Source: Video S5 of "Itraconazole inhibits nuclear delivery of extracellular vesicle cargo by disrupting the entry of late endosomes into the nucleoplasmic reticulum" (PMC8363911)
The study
The authors work on how material from extracellular vesicles, carried in late endosomes, reaches the nucleus of recipient cells, and test what the antifungal drug itraconazole and related compounds do to this route.

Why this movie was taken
It is part of a live-imaging set comparing solvent, itraconazole and hydroxy-itraconazole. Human SW480 colon cancer cells co-express ER-GFP (green; peripheral endoplasmic reticulum and nuclear envelope, including its invaginations) and Rab7-RFP (red; late endosomes). If the identification is right, the cells had 10 µM itraconazole for 5 h before imaging. High-magnification view, one panel, a single optical section (0.2 µm), live at 37°C, one frame every 20 s; the printed clock (min:s) runs from 00:00 to 04:40. A scale bar is drawn, but its length is not given for this file.

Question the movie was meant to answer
Where are the Rab7-labelled structures relative to the ER and nuclear envelope, and do they change position over about 5 min?

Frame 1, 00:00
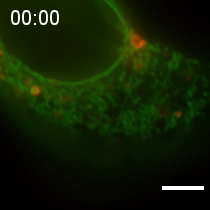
The ER and nuclear envelope form one continuous membrane system, with late endosomes scattered through the cytoplasm around it. ER-GFP outlines the envelope as a mostly smooth rim around a dark nucleus and fills a dense tubular network out to the cell edge. Rab7 sits on the cytosolic face of late endosomes. In other cells its effectors link them to dynein or kinesin for travel along microtubules, while sterol-sensing ORP proteins bridge them to VAP proteins on the ER. Other work proposes that a VAP-A–ORP3–Rab7 complex docks late endosomes at the outer nuclear membrane in envelope invaginations, from which vesicle cargo could enter the nucleus [PMC12224920]. Itraconazole, which disturbs cholesterol handling, may interfere with this step; the movie tests where the endosomes sit and whether they move.

At the start, late endosomes are spread between the nuclear surface and the periphery. The largest is a Rab7 ring with a dimmer lumen, pressed close to the envelope at one side of the nucleus, perhaps swollen or a tight cluster. Next to it the envelope is blurred, with a faint second edge and a short, faint ER-GFP spur pointing into the nucleus, possibly a fold lying mostly outside this section. Another bright endosome, overlapping ER signal, lies a short way from the rim; smaller ones sit deeper in the ER network. No Rab7 structure is clearly inside the nucleus or the spur. Closeness alone does not prove tethering, and one frame cannot show a drug effect.

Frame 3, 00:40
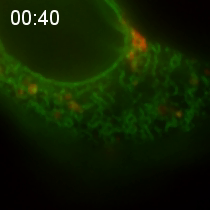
Late endosomes are remodelling and moving locally while the nuclear envelope holds its shape. The large Rab7 compartment stays beside the nucleus, but its ring, still round at 20 s, becomes a wedge with a smaller lumen by 40 s, and Rab7 signal extends along the envelope. A separate Rab7 spot now lies close to the rim nearby. Membrane tubulation, a docking neighbour, or rearrangement within a cluster could each explain this; endosomes entering or leaving the thin optical section could too, so fission or fusion is not established.

Staying here fits tethering to the outer nuclear membrane, but crowding between the nucleus and the nearby cell edge could also hold the compartment in place. Elsewhere, an elongated Rab7 group beneath the nucleus appears to shift along the nucleus and somewhat outward into the ER, mostly between 20 and 40 s, probably by microtubule transport. Dimmer Rab7 spots remain where it started, so only some of its members may have moved. A peripheral endosome barely moves. ER tubules rearrange around them. No Rab7 structure has clearly entered the nucleus or an invagination.

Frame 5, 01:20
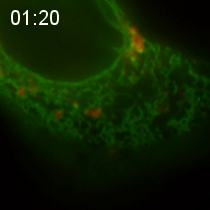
Late endosomes are showing two behaviours: some travel and then pause, while the large group stays at the nuclear surface. The elongated Rab7 group below the nucleus seems to have moved through the ER by 01:00, along the envelope and away from it, and a compact Rab7 body then stays almost still to 01:20, gaining a small side lobe. A burst and stop suits motor-driven transport along microtubules, but another endosome rising into this thin section could look similar. Toward the periphery, a bright endosome had held its place since the start while a dim neighbour brightens into a crescent by 01:00; at 01:20 the endosome is gone and only faint patches of the crescent remain. They may have moved off quickly or left the section; fusion is not shown. Two endosomes further along the nucleus hold position while one dims and the other brightens, probably through small changes in depth.

The envelope-side Rab7 mass loses its clear lumen and becomes lobed along the rim, making a cluster somewhat more likely than one swollen endosome. Beside it, the blurred inner edge of the envelope sharpens into a second ER-GFP line, and the spur, faint from the start, becomes distinct. The section is probably shifting onto an existing fold or an obliquely cut wall, rather than the envelope folding now. Rab7 lies near the spur's base, with none clearly inside it.

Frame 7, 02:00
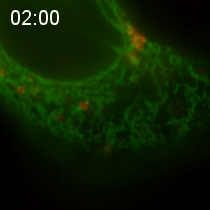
Late endosomes below the nucleus are moving back toward it, while those at the envelope stay put and rearrange. The compact body that had paused loses its side lobe and reverses, retracing part of its outward route, mostly in the first 20 s and then more slowly; its distance from the rim shrinks by about a third. The small Rab7 spot ahead of it moves the same way before fading, perhaps out of the section. A neighbour drifts slightly outward and dims, so cell drift is not the cause. A return along the same route suits bidirectional travel on a microtubule, with dynein perhaps taking over from kinesin, though moving ER could carry both. The body is still separated from the rim by ER at 02:00.

At the nuclear surface, a dim lumen reappears in the main Rab7 mass, so its earlier loss was probably a change in depth or shape; a ring-shaped endosome within a cluster fits best. A lower lobe now overlaps ER-GFP more strongly, consistent with close contact or simple overlap in depth. The intranuclear spur persists, favouring a real envelope fold, but no Rab7 has visibly entered it.

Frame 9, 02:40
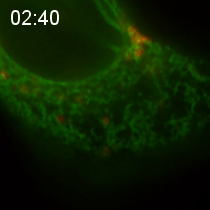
The envelope-side late endosomes keep reorganising without leaving the nucleus. By 02:40 the lower lobe resolves into a distinct Rab7 body and a dimmer spot nearer the rim, with ER-GFP around and between them, while the upper mass stretches into a point toward the cell edge. This strengthens the reading of several endosomes packed among ER membranes, held by contacts or confinement, though pulling by a motor or tubulation could produce the point. The envelope fold persists with Rab7 near its base, still none clearly inside.

Below the nucleus, the compact body continues slowly inward but dims, probably slipping out of the section before reaching the envelope. Farther out, a Rab7 endosome is barely detectable at 02:20 and distinct at 02:40; it may have risen from another depth or travelled in. The outer neighbour brightens again almost in place, so its earlier dimming was probably a depth change. Inward transport therefore continues, but arrival and docking at the envelope are not shown.

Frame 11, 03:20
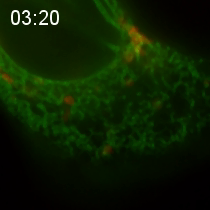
Late endosomes below the nucleus are still remodelling, and one probably moves inward through the ER. A bright, elongated Rab7 body appears by 03:00 about a third of the way from the envelope to the outer edge of the ER, perhaps the dimmed one re-entering the section, and rounds up by 03:20. The endosome farther out holds still until 03:00, then its compact spot disappears and a faint Rab7 streak reaches toward that body. This could be motor-driven transport blurred along a track, stretching, or a tubule pulled from the inner body; contact or fusion is not shown. Another deep endosome drifts outward, dims and vanishes from view, a peripheral one brightens almost in place, and by 03:20 two others become clear in the ER on the cluster's side of the cell, one of them probably a dim one rising into the section.

At the nuclear surface, the cluster's distinct lower body fades while the spot nearer the rim strengthens, through local movement or a depth change. Rab7 also becomes clearer farther along the envelope. The envelope spur is brighter and can be followed farther into the nucleus, but Rab7 still lies outside it. The cluster thus remains confined yet internally mobile, which alone cannot reveal an itraconazole effect.

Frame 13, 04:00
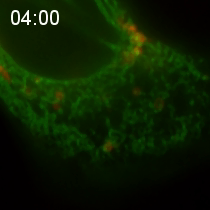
Late endosomes below the nucleus are still moving, now in both directions. The rounded Rab7 body shifts inward and sideways along the nucleus in the first 20 s, then nearly stops; the faint streak behind it resolves into a second Rab7 body that follows and narrows the gap. This favours two endosomes on a shared track, probably dynein-driven, over a tubule, though fission of one endosome remains possible. Both stay separated from the rim. Another endosome deeper in the ER moves away from the nucleus, also mostly in the first 20 s, while the peripheral one barely moves, so whole-cell drift cannot explain the motion. Farther out, a nearly stationary endosome resolves by 03:40 into a Rab7 ring around a dim lumen, as expected for Rab7 on the limiting membrane of a single large late endosome.

At the envelope, the large Rab7 mass resolves into a chain of beads and its point withdraws, strengthening the cluster reading. A separate small Rab7 spot stays against the lower rim, and an ER strand runs from the envelope to another endosome; contact is plausible but unproven. The spur persists without Rab7 clearly inside.

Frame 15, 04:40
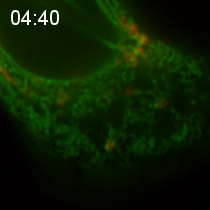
Late endosomes at the nuclear surface keep rearranging, and one briefly lies at the mouth of the envelope fold. A Rab7 spot appears at the spur's base at 04:20, overlapping its ER-GFP; by 04:40 it is dimmer and slightly farther out, on the cytoplasmic side, so it did not advance into the fold. The spur looks longer and sharper, continuing a gradual change, probably as the section cuts more of an existing fold; growth is not shown. No Rab7 is clearly inside it. The bead chain loosens into separate bodies with ER-GFP between them, and the lower one becomes a broad, ring-like endosome, further support for a cluster.

Below the nucleus, the leading endosome of the pair gets no nearer the rim while the follower closes up, leaving one dim, two-lobed patch by 04:40; docking with each other or overlap in depth could explain this, and fusion is not shown. Farther along the nucleus, a Rab7 group at the edge of the view reaches farther through the ER parallel to the envelope, by tubulation, by endosomes spreading along a microtubule, or by a longer structure sliding into view. The peripheral endosome barely moves.

Over the movie, endosomes approach and linger at the envelope without visible entry. That fits a block by itraconazole, but without the solvent control it cannot show one.

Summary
ER and nuclear envelope form a continuous membrane system around which late endosomes move, pause and cluster. Motors probably supply the travel and membrane contacts or crowding the retention, but neither was tested here. At 00:00 a large Rab7 ring sat against one side of the nucleus. It became lobed by 01:20, pointed toward the cell edge by 02:40, and loosened into separate bodies with ER-GFP between them by 04:40, so it was most likely a cluster. It stayed beside the envelope throughout. Below the nucleus, Rab7 bodies moved in short bursts. One probably moved outward by 01:00, paused, then reversed along much of the same route from 01:20 to 02:40, as expected for bidirectional microtubule transport. Later a leading body, perhaps the same one, came closer to the envelope until 03:40 and then stopped short of the rim, while a second followed and closed up on it by 04:40. Other endosomes moved outward, barely moved, or left the section, so whole-cell drift cannot explain all the motion. An envelope fold, faint at 00:00 and distinct from 01:20, looked longer by 04:40. Rab7 reached its mouth at 04:20, but none was clearly inside.

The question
Partly answered. Late endosomes lie both within the ER network and next to the nuclear envelope, and many change position within 5 min. The envelope-side cluster remains at the nuclear surface in every frame while its members rearrange (00:00, 01:20, 02:40, 04:40). Endosomes below the nucleus shift over tens of seconds (00:40 to 02:40, 03:20 to 04:40). No Rab7 structure is clearly inside the nucleus or the fold; the closest is at the fold's mouth at 04:20, slightly farther out at 04:40. One thin section can miss entry above or below it and cannot prove contact. Another movie of the set, whose treatment its file name does not give, shows Rab7 bodies well inside an invagination, so this labelling can reveal entry where it occurs. The present movie's format and its sister close-up support identifying it as the itraconazole Video S5, but one cell without its matched solvent control cannot show a drug effect.

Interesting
First, the envelope fold appears to lengthen, while the neighbouring rim resolves into two lines, the inner brightening gradually and the outer one weakening at first (00:00 to 04:40). Because the fold is already faintly present at the start and these changes go together, slow focus drift revealing an existing groove is more likely than growth. I am confident it looks longer, but not that it grows. Fast z-stacks with a lamin marker would decide.

Second, the sharply focused ER margin below the nucleus moves outward by about half to three-quarters of the scale bar while gaps open in the network (00:00 to 04:40). Blurred ER-GFP already lies beyond the margin at 00:00, and the outer edge of that haze moves much less, so focus drift probably explains most of it; some spreading, or ER pulled along microtubules, remains possible. Confidence in real spreading is low. A plasma-membrane marker, z-stacks and nocodazole would test this.

Third, a Rab7 group beside the nucleus becomes a line parallel to the envelope (03:20 to 04:40). It could be a tubule, or endosomes queued on a microtubule; because it runs out of view, a longer structure sliding in is also possible. The visible line clearly lengthens, its cause is not clear. A wider field and super-resolution imaging with labelled microtubules and a luminal cargo would separate these, since a tubule should show continuous membrane and queued endosomes separate lumens.

